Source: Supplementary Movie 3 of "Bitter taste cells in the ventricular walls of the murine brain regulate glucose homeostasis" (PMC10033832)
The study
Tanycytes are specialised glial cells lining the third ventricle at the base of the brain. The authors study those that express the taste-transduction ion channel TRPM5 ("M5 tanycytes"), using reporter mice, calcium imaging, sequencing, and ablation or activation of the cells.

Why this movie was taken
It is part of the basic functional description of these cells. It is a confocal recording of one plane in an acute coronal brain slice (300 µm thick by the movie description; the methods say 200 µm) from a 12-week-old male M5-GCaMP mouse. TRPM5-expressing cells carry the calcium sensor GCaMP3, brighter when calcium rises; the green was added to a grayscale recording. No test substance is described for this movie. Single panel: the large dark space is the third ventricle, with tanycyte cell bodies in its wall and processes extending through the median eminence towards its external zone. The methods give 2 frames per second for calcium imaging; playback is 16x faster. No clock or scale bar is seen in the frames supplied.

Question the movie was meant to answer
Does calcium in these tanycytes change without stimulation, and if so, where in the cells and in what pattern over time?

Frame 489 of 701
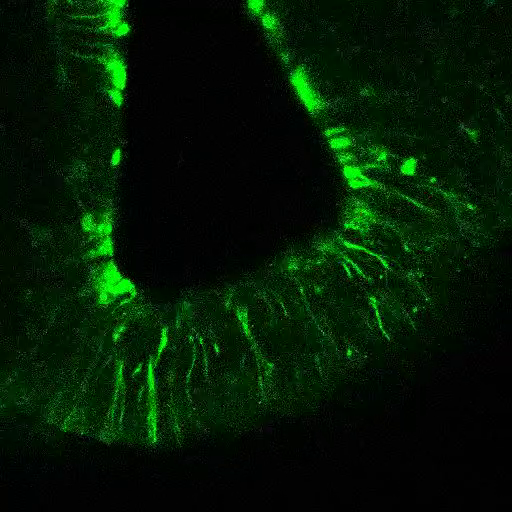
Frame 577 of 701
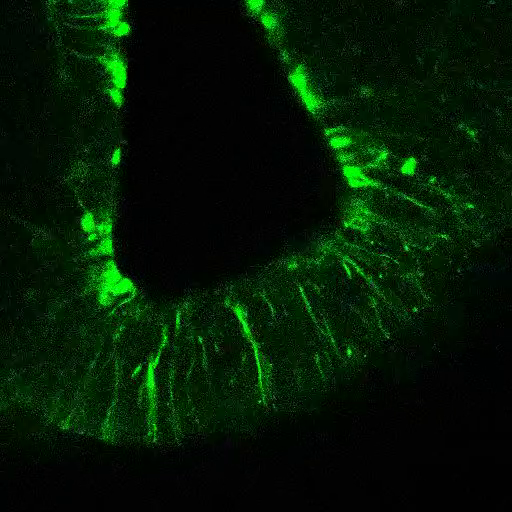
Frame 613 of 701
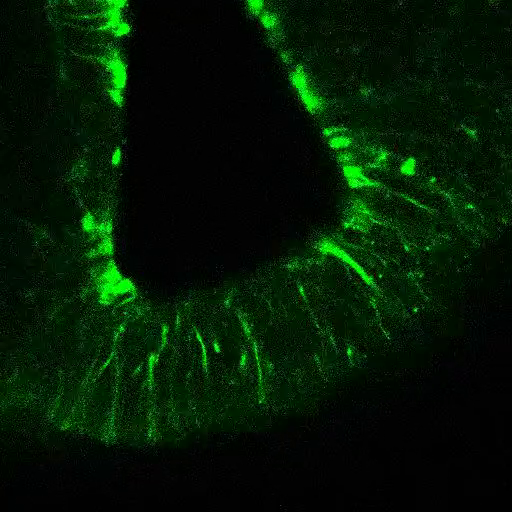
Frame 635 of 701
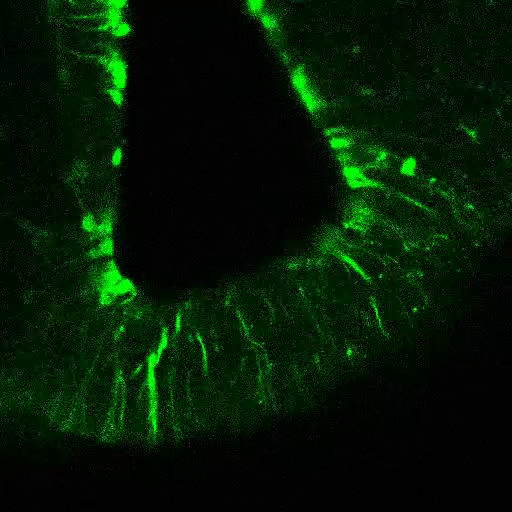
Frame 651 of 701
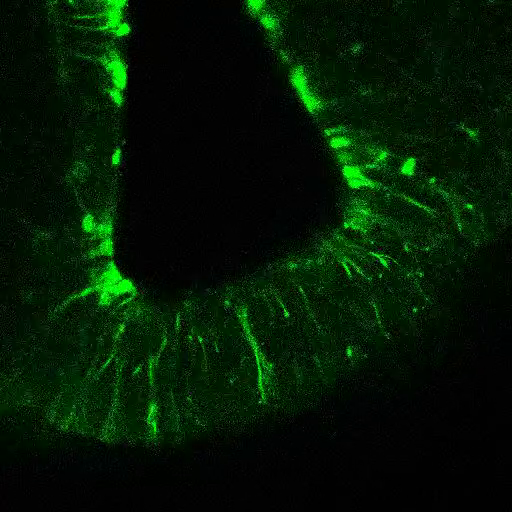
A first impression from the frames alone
The start site moves from the outer process to the proximal process, and one site sends calcium both ways. Seen (notes): after three outer pulses that failed, the seventh large rise starts within the proximal process. One edge spreads outward and another reaches the apical end. Earlier large rises entered from the outer end or converged from both ends. Inference: the cell has several possible initiation sites, and the least recently used, best refilled stretch may take over. The failed pulses might also have primed the proximal store. A switch of pacemaker site within one tanycyte is not explained by the background.

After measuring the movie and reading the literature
One calcium wave started mid-process, spreading both ways
In one glial cell lining a brain ventricle, 1 of 8 large calcium waves first appeared just below the cell body and ran both ways, while the other 7, including the next one, came in from one or both ends.

What could not be tested comes first. There is one event, in one cell, in one optical plane. No z-stack shows that the start site and a nearby twig belong to one cell, and nothing here tests the mechanism.

Tanycytes stretch from the ventricle to the portal vessels, so the start of a calcium wave decides which end of the cell hears first. The first reader claimed that a corner tanycyte, whose large waves had come in from its ends, once began a wave inside its own proximal process.

The pixels confirm that for 1 of 8 large events. Along a line over the process, half-rise comes at frame 593.8 in the proximal stretch, 597.6 in the middle, 601.1 in the outer part and about 604 at the apical end. The order held in 15 of 15 combinations of threshold and path. In the other seven, one or both ends led. The outer end was flat from 585 to 601, and drift or repeated frames do not explain it.

The interpretation needs trimming. The start site did not move for good: the next event came from the outer end. Three outer pulses did fail beforehand, but one or two outer-only rises also preceded five earlier events that did not start proximally. Nor was the rest unusual: 94 frames, against 88-96 before three apically led or converging events. A slow inner clock of about 47 s fits four intervals, but I grouped them after the fact.

The main doubt is anatomical. A twig that meets the process near the start site lit from 571, and a blurred glow drifted from the junction to the start site at 589-593 before take-off. The junction signal was not special among the twig's 14 firings, and a twig firing that close is expected about half the time, so entry by this route is neither shown nor excluded. A branch just out of focus also remains possible. My scan of six other strands could not say whether such starts recur.

The paper used this cell. Fig. 2b plots the event near 4.3 minutes, and its text reports two-way waves, direction changes and part-cell rises. Fig. 2a even draws two-way spread on other processes. Fig. 4 and the supplement text do not resolve start sites. Local, failed and two-way waves are known in astrocytes, Müller glia and models. What is left as new is the resolved order of one event: a new case of a known kind.

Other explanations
1) Entry through a side twig meeting the process, in projection, at about (341,258) (about 0.25). For: it lit at 571; its base brightened by 573-579; a blurred glow sat near the junction, its centre going from (339,257) at 589 to (340,254) at 593 before take-off at 595. Against: junction rises near noise; the rise there after the 571 firing (+36) was exceeded after 4 of the other 13 twig firings (+47 to +86, though main-process events contribute to some). The twig fires about every 48 frames, so a firing within 24 frames before G is expected about half the time. I withdraw the earlier argument that 13 other firings gave no proximal start: with only one proximal start it proves little. Same cell or not: unknown.
2) Out-of-plane branch or overlapping process (about 0.2). For: one plane, crowded bundle, broad first glow (minor sd 2.5 px at 591-593; 2.1-2.4 at 595-601). Against: same midline and continuous edges.
3) Trigger from the upper neighbour lit at 587-593 about 10 px away (about 0.05). Against: it fires much more often (24 peaks against 8), and the paper says spread between tanycytes was rarely seen.
4) Drift, repeated frames, saturation (<0.03): checks.

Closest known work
Nearest: PMC10033832 (source; passages, Figs 2 and 4 opened): same cell and event plotted; two-way waves, direction changes and part-cell rises reported. New beyond it: only the resolved order of one event, proximal first.
PMC8806189 (Müller glia; passages opened): separate calcium compartments, side-process transients independent of the stalk. Differs: retinal-wave driven, developing retina, no start-site switch in the passages read.
PMC11649242 (cortical astrocytes; passages opened): events start in the arbor, stay local below a threshold, else reach the soma and spread outward. Differs: sensory-evoked, distal start.
PMC4300085 (model; passages opened): abortive versus propagating IP3-receptor waves. Differs: theory.
PMC8706707 (zebrafish cerebellar radial glia; passages opened): spontaneous waves between cells. Differs: not sites within one cell.
PMC7322081, PMC5589884, PMC11089000: search abstracts or openings only; not opened.

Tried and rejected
Displaced second fibre. Hidden in-plane outer pulse: outer end flat 585-601. Drift, repeated frames. Threshold or path choice: order held in 15 of 15. Failed pulses as cause: outer-only rises also preceded 5 events that did not start proximally. Unusually long rest: no. Lasting shift: H returned to the outer end. Repeat in other strands: scan inconclusive. Testing the 47 s clock in Fig. 2b after the movie's end: confounded by an outer wave near 5.55 min.

